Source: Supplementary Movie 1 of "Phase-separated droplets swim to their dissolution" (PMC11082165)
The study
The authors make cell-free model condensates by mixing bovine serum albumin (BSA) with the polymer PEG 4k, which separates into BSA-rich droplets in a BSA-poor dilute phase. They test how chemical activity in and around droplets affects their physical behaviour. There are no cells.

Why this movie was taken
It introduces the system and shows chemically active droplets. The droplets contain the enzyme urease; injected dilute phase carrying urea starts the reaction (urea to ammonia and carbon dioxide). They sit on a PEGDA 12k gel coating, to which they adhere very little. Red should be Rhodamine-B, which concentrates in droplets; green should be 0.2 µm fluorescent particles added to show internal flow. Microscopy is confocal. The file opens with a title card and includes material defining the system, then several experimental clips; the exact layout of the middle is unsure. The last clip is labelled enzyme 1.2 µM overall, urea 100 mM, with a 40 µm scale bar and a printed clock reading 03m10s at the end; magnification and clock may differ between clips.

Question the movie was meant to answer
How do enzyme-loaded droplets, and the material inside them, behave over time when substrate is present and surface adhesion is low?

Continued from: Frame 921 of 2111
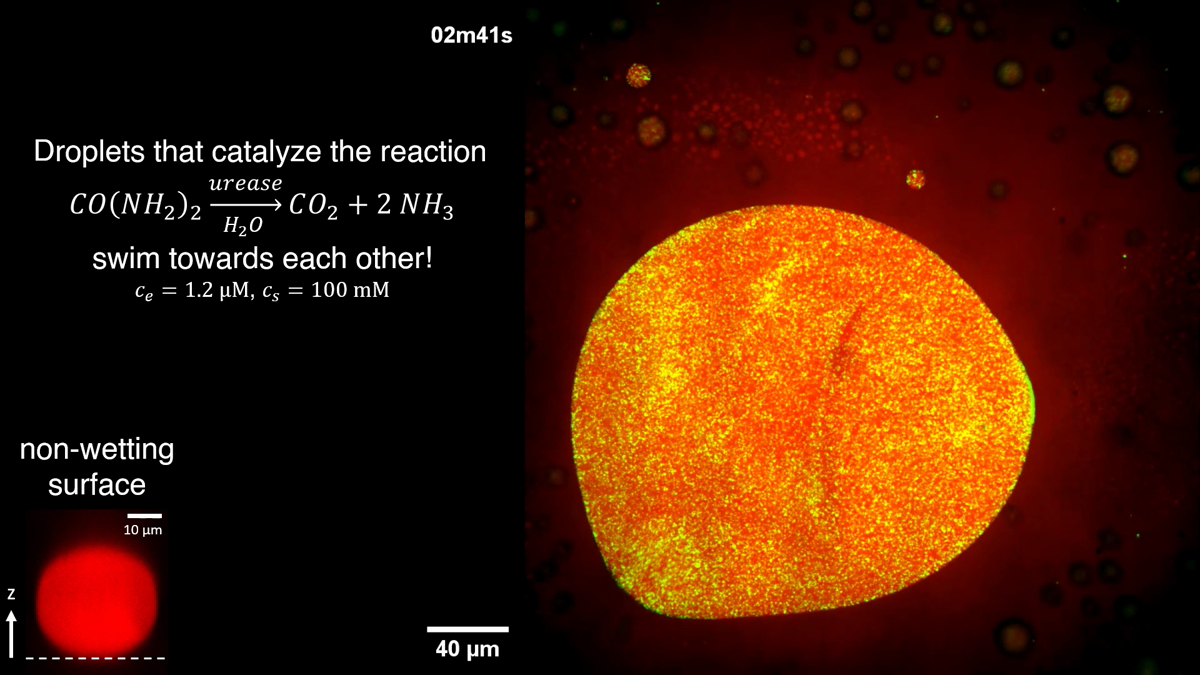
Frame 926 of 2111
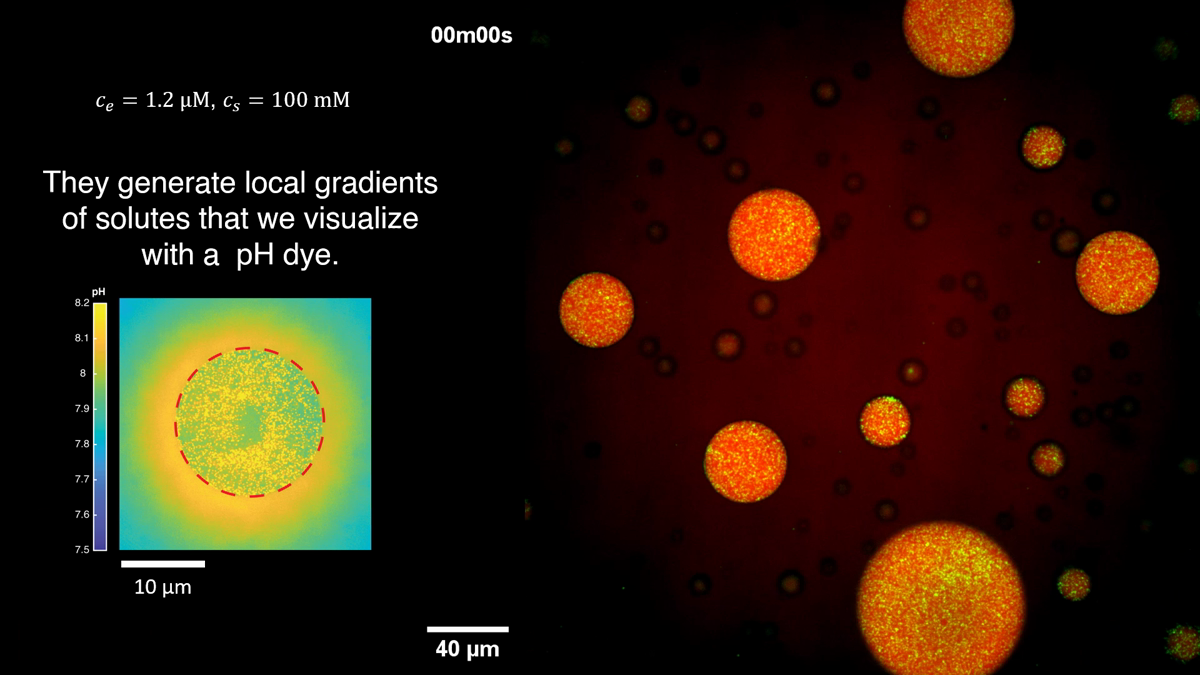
Urease droplets surround themselves with alkaline product, which gives the attraction a plausible cue. The pH map of a separate droplet, about 18 µm across, shows roughly pH 8.1 just outside its edge, falling to about 7.8 within some 10 µm. Ammonia picking up protons would raise pH this way, and since small solutes cross 10 µm in about a tenth of a second, continuing catalysis must sustain the halo. It is stronger on one flank, probably because of a neighbour, flow or uneven substrate. The speckled interior should be read cautiously, as the dye may respond differently in the dense phase.

This is direct support for the product fields I had inferred, though the map shows neither tension nor overlap between droplets, so Marangoni flow remains a hypothesis.

The main view restarts at 00m00s with round, separate droplets, about 24 to 82 µm across. It is a new clip, so the merged body has not split. Particles are concentrated toward one side of the largest, perhaps from incomplete mixing or flow; motion is not yet visible.

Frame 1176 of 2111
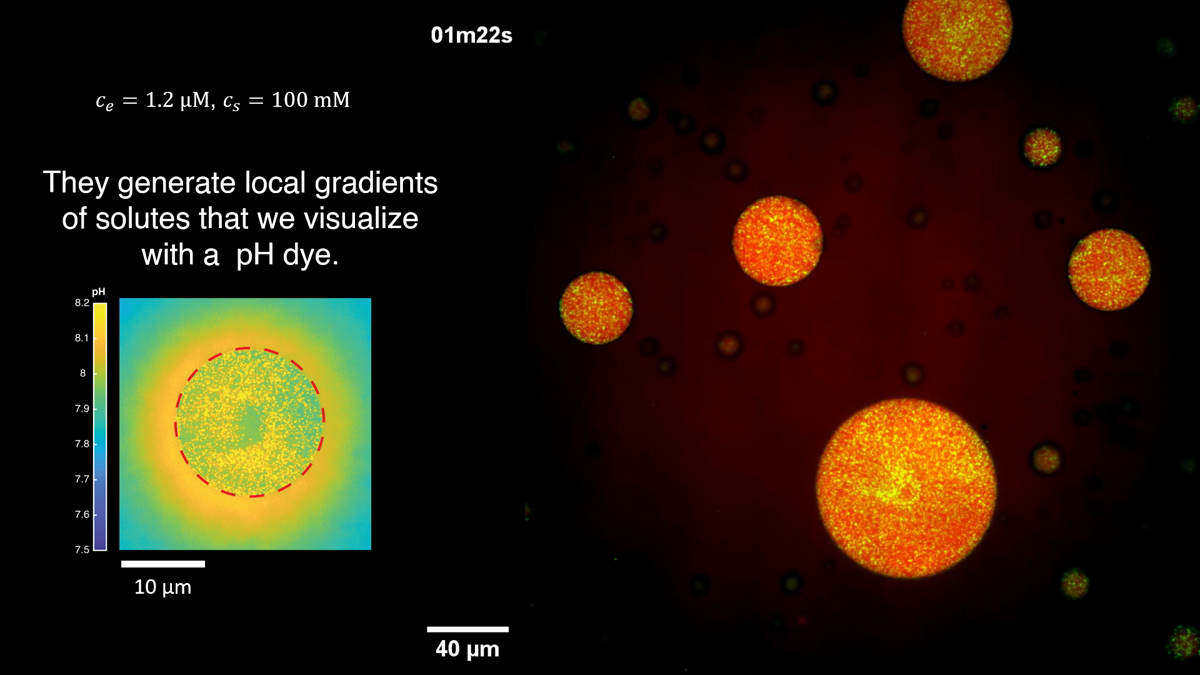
The largest droplet keeps foraging without loss of liquid: it swims about 60 µm across the gel in 82 s, part of that being the recoil of each fusion. It absorbs a 24 µm droplet by 40 s, then a 41 µm one at about 1m04s and a 19 µm one by 1m18s. All three first travel about 18 to 24 µm toward it, speeding up as they near, while a 16 µm droplet beside the last stays put, ruling out bulk drift. Even 45 µm droplets farther off creep about 4 µm inward. A large urease-rich body should release more product, so its halo would reach furthest, but this clip does not map pH.

Particles gather into a changing central patch rather than the fixed one seen earlier, which suggests recirculation, perhaps Marangoni-driven, on top of fusion stirring.

The product is about 88 µm across against 86 µm predicted. Unfused droplets of 36 to 45 µm look about 2% narrower, a first but weak hint of dissolution that a focus change could mimic.

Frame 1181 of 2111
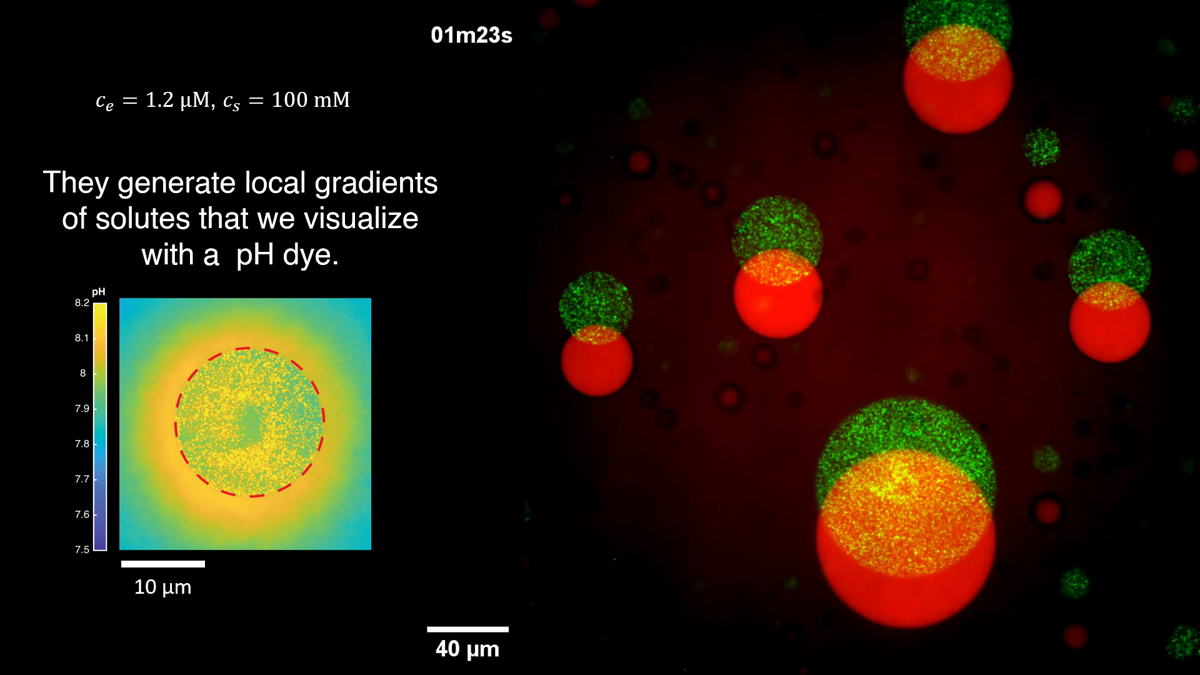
The droplets did not visibly swim, fuse or dissolve in this second. The stage moved between the two channel acquisitions, so the Rhodamine-B signal of every droplet, large or small, is offset from its particles by the same roughly 25 µm. Swimming toward neighbours would give each droplet its own direction and distance, whereas spacing within each channel is unchanged. The apparent crescents are therefore not unmixing.

The separation offers a partial look at the BSA-rich phase without tracer overlay. Where exposed, Rhodamine-B is nearly even up to a round edge, giving no sign of a second protein phase or a depleted rim, though the droplet's middle is still overlain. The tracer patch stays near the centre of its own outline, so it is probably particles gathered by flow or incomplete mixing rather than denser protein.

The largest droplet remains about 88 µm across. The newly exposed droplet at the upper edge is whole and round, about 54 µm, so tension still dominates its shape.

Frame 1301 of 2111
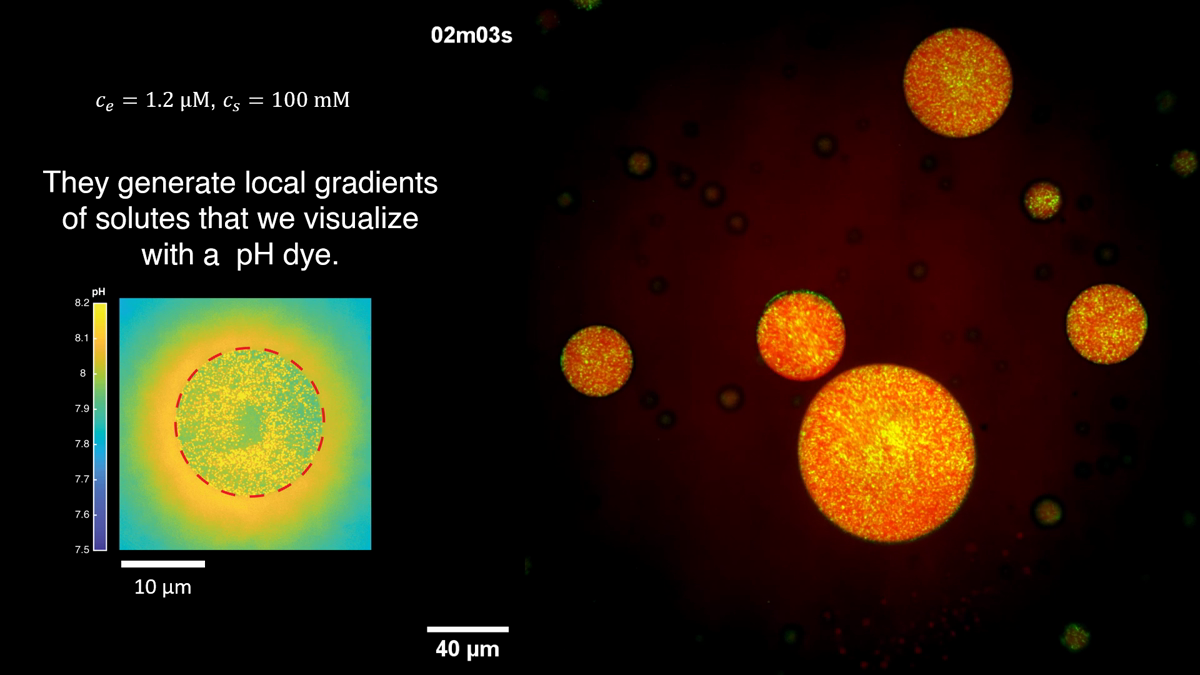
The largest droplet and a 43 µm neighbour are attracting each other, and the pull strengthens as they near. The large one first swims alone at about 1 µm/s, while its neighbour barely moves until about 1m49s. Both then accelerate to roughly 2 µm/s, the larger veering toward its partner. Their gap falls from about 69 to 6 µm without visible contact. The other droplets and gel spots stay nearly still, excluding drift. Such acceleration would be expected if product halos overlap more steeply at short range; this clip cannot map that.

Tracers in the large droplet change from a central patch to a band reaching its leading side, then return to the centre. That suggests continuing recirculation, plausibly Marangoni-driven, with no sizeable fusion to stir it. The neighbour's trailing tracer fringe probably reflects channel lag.

Fine dye-rich specks now lie in the large droplet's wake, as in the first clip. They may be shed residue or newly condensed BSA. Its width falls at most 2%, so dissolution remains unproven.

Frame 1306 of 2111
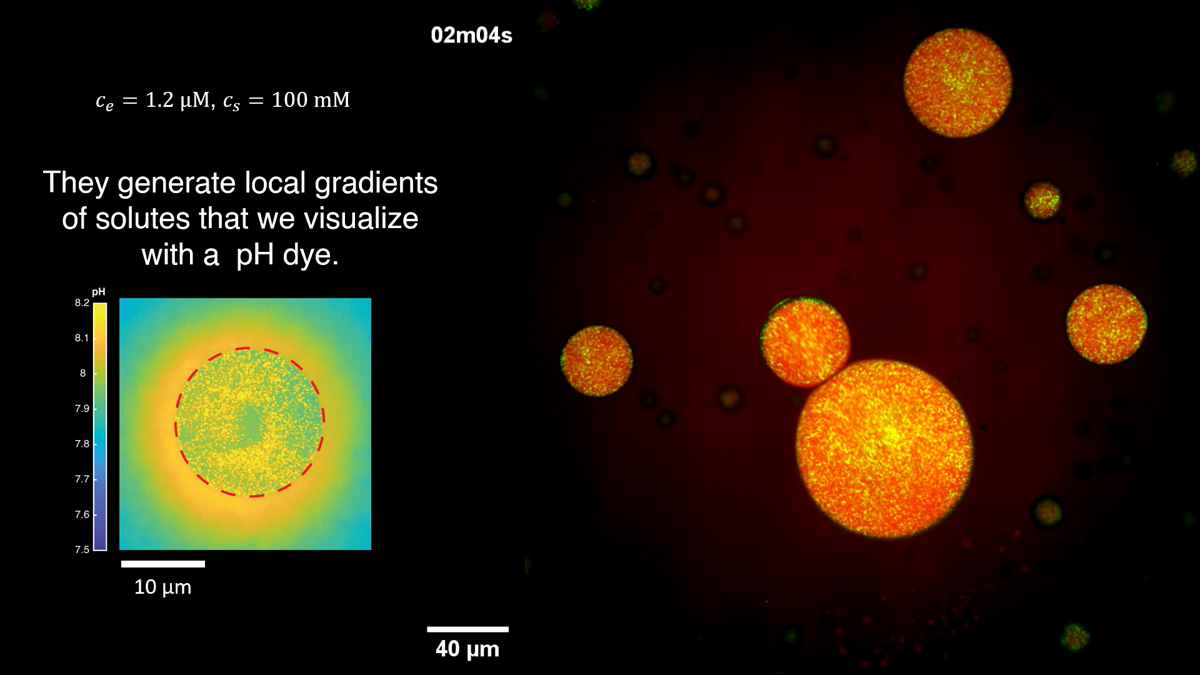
The two urease droplets have met but not yet merged. Their 6 µm gap closes in about 1 s to a barely resolved seam, both contributing: the smaller advances roughly 4 µm and the larger 2 to 3 µm, faster than the earlier 2 µm/s. The larger droplet's face flattens against its rounder neighbour, as expected when the smaller has higher Laplace pressure, and residual dilute phase probably still separates them.

Particles streak along the pair's axis in the neighbour and the facing part of the larger droplet, yet remain dots in the other droplets. This rules out stage blur and fits faster motion or internal flow near the contact, perhaps from steepening product fields, though film drainage could also contribute now.

Fine specks behind the larger droplet drift 1 to 3 µm after it, while a nearby small droplet stays fixed. They are therefore suspended in moving dilute phase, weakening my idea of residue left on the gel. Neither droplet shrinks measurably.

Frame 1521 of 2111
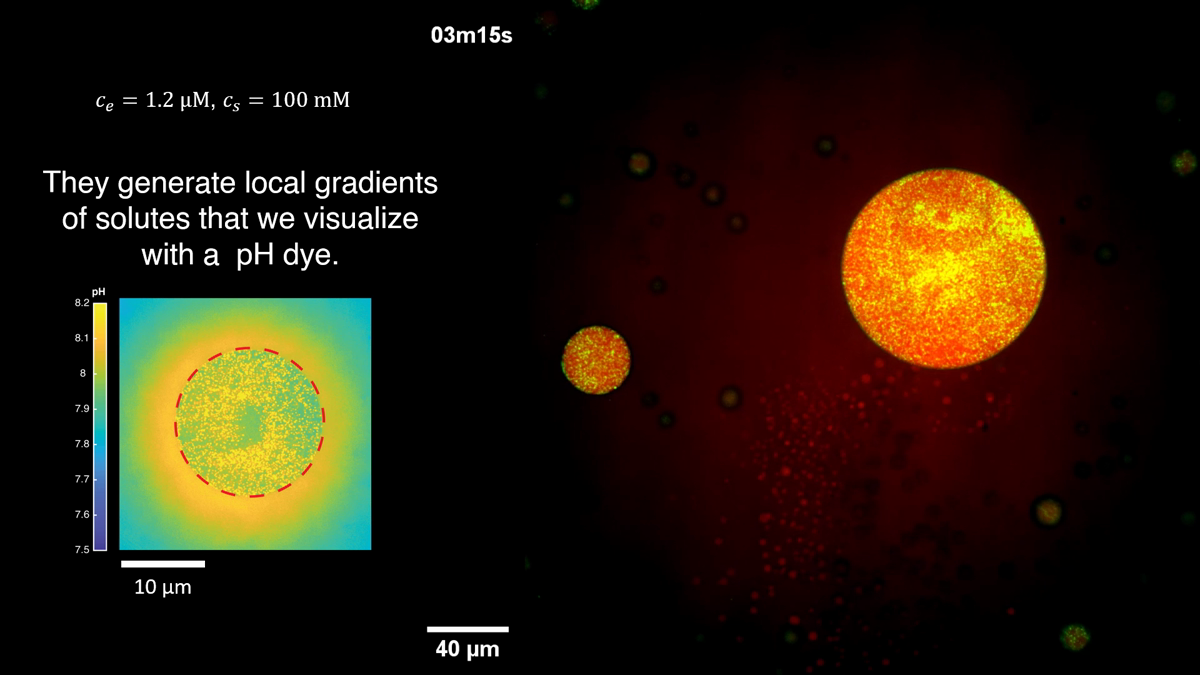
The large droplet keeps swimming toward partners, and they respond. Fused with its 43 µm neighbour by 2m06s, it advances at first at under 1 µm/s, rising to about 1.7 µm/s as it and the 53 µm droplet ahead close their gap from about 107 to 26 µm by 3m04s. That droplet also speeds up, while a 39 µm one at the side comes about 10 µm inward by 3m04s and about 25 µm before contact. A nearby 17 µm droplet and the gel spots barely move. The large droplet then takes all three in quick succession, necking with the 53 µm droplet at 3m09s and joining the other two by 3m13s; it ends about 99 µm across against 98 predicted, and particle-rich patches remain unmixed.

Tracer patterns reshape repeatedly before these fusions, when its width is steady, strengthening the case for sustained recirculation, plausibly Marangoni-driven.

Dye-rich, apparently tracer-free specks multiply in its wake. They are probably BSA recondensing where the alkaline halo has passed, as the authors' caption says of specks behind another active droplet, though tiny shed fragments could also lack tracers.

The three unfused droplets narrow steadily by about 3 to 4% by 3m04s while the large one's section changes less than 1%. A focus drift should alter the large section most, so slow dissolution is likely.

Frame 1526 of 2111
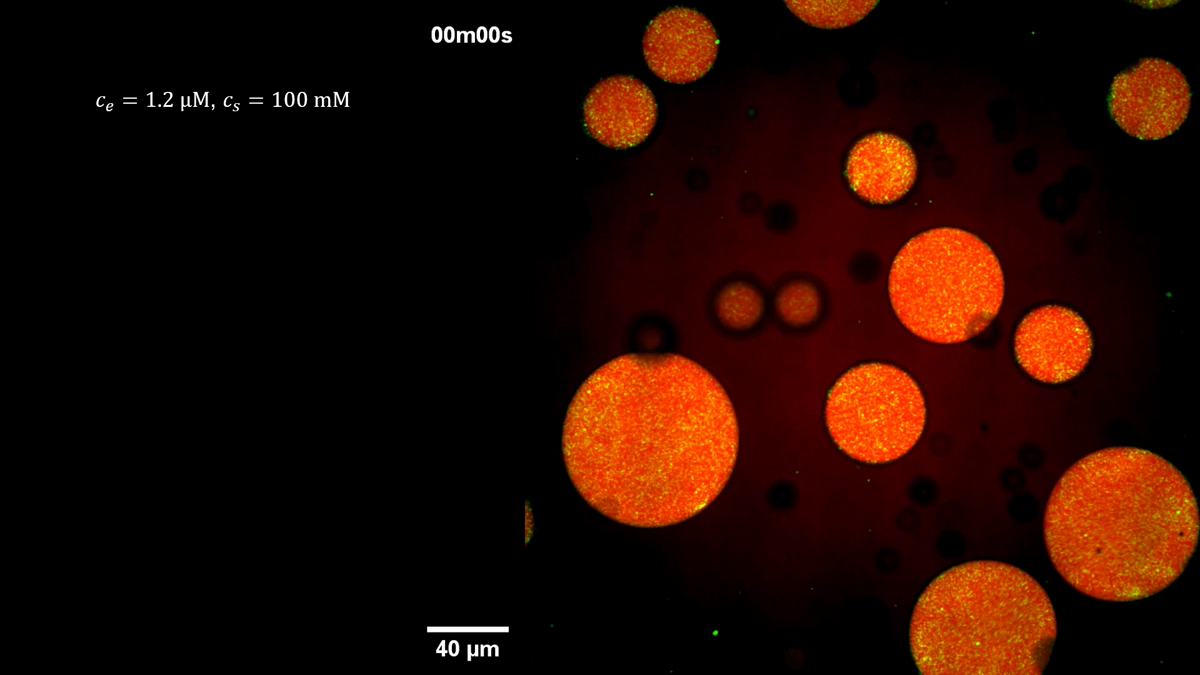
The droplets in this new clip are a fresh population near the start of their urea exposure, with the clock back at 00m00s and the same enzyme and urea amounts. The merged droplet has therefore not split. These droplets are round and separate, roughly 20 to 86 µm across, so interfacial tension dominates while the low-adhesion gel leaves them free to move.

Most droplets hold their particles nearly evenly, without the bands and central patches that built up in the previous clip. The dilute phase also lacks the dye-rich specks seen behind that swimming droplet. This starting state makes it more likely that patches and specks develop during activity, though focus and batch differences remain possible.

Several neighbours lie only about 7 to 20 µm apart, including one droplet of about 56 µm with three smaller ones around it. Product halos of the reach mapped earlier could soon overlap here and bias motion, but neither attraction nor dissolution can be judged yet. Dark notches on some edges are probably shading by small droplets at other depths, not vacuoles.

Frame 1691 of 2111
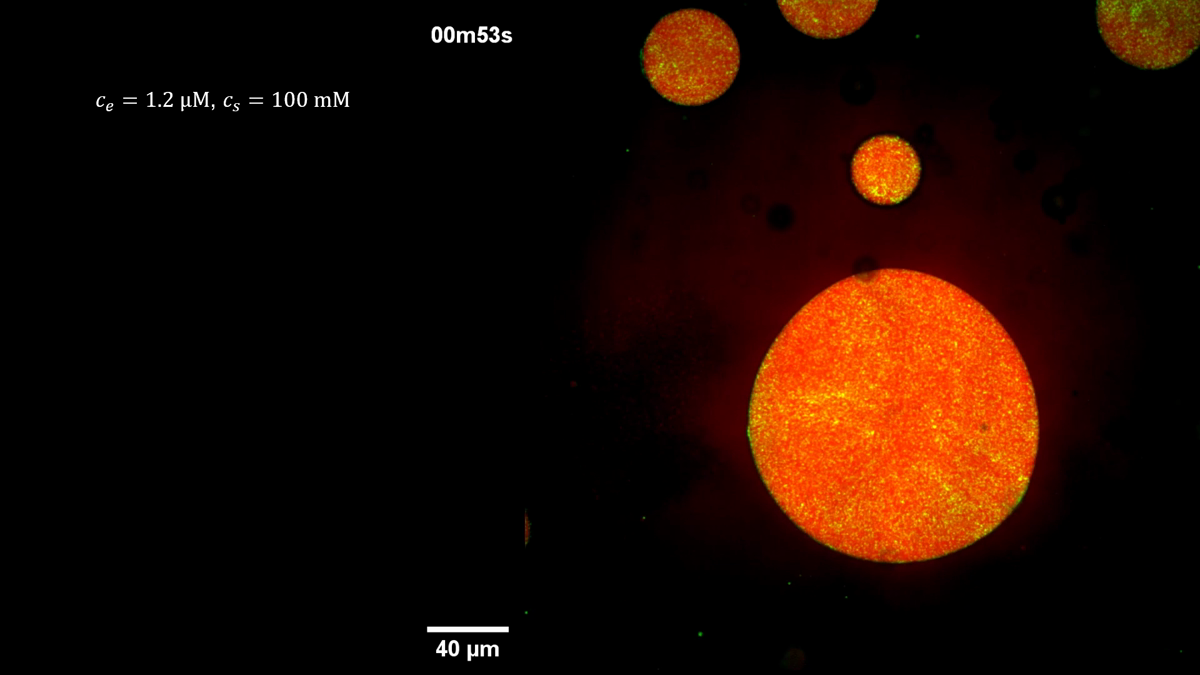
The droplets attract and fuse so quickly that most of the crowded group becomes one body within 45 s. The two large lower droplets join first, by 7 s, as does a separate pair at the upper left. The lower body then moves toward a 56 and 48 µm pair, which merge at 15 to 19 s. By 27 s these are one body and the 38 µm droplet beside them is gone, almost certainly absorbed.

Meanwhile the 86 µm droplet swims about 48 µm toward them, accelerating from roughly 1 to over 2 µm/s and absorbing small out-of-focus droplets on its path, with particles streaked along that path while a 20 µm gap remains. Steepening product fields driving Marangoni flow could explain this, though translation blur contributes. A 35 µm droplet, now only about 32 µm from the merged body, shifts just 2 to 3 µm, so proximity alone does not set speed; small size or slight gel contact probably limits it.

At 35 s a thin film of dilute phase still separates the flattened faces; it breaks by 45 s, leaving a faint arc and unmixed particle bands. At about 142 µm against 121 predicted, the body is probably flattened, so width alone cannot reveal dissolution.

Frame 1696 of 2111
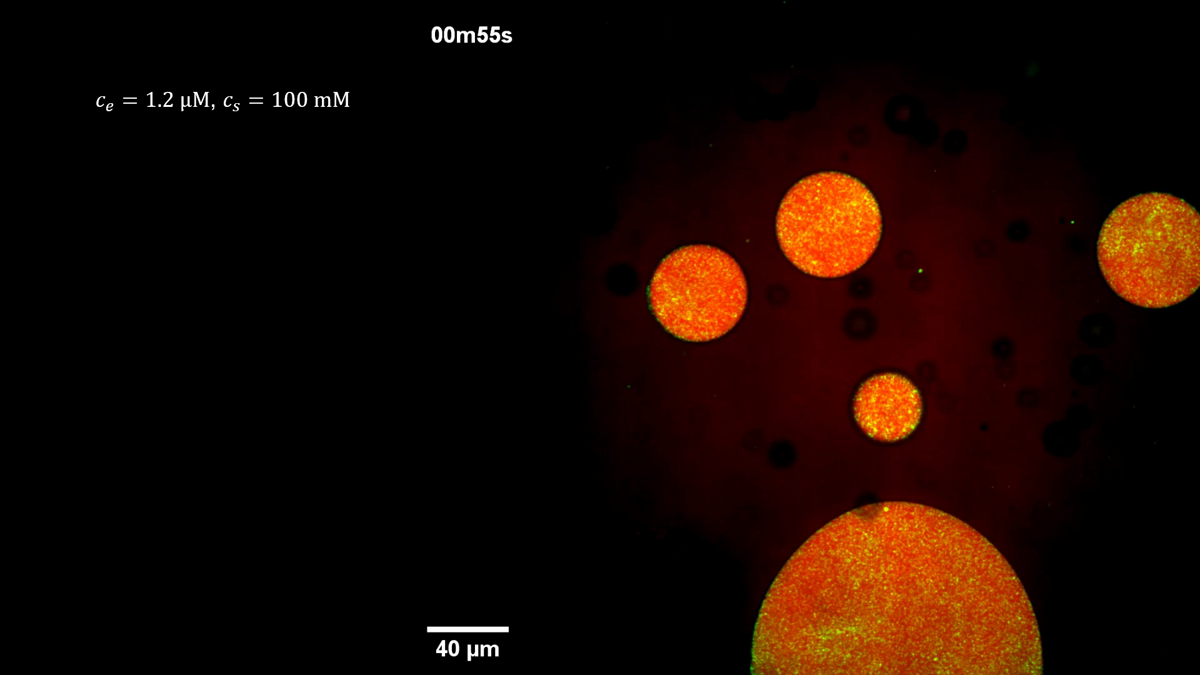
Two pairs of droplets keep drawing together, although most of the apparent movement is a stage shift that carries gel spots and droplets the same way, about 116 µm. Measured against the spots, the 142 µm merged body advances about 2 µm in 2 s, its leading edge sliding over a dark spot, while the 35 µm droplet stays put. Their gap falls only from roughly 31 to 29 µm, and some of that could be late rounding after the last fusion. This again suggests that the smallest droplets respond least.

Away from the large body, a 47 µm droplet glides about 3 µm toward a 52 µm neighbour that barely moves, closing about 26 to 23 µm. It moves sideways rather than straight toward the giant, so the nearest neighbour's product halo probably outweighs that of a larger, more distant source. Both channels overlap well here, so the positions are trustworthy. The merged body's particle-rich band travels with it, still unmixed, and no dissolution is measurable.

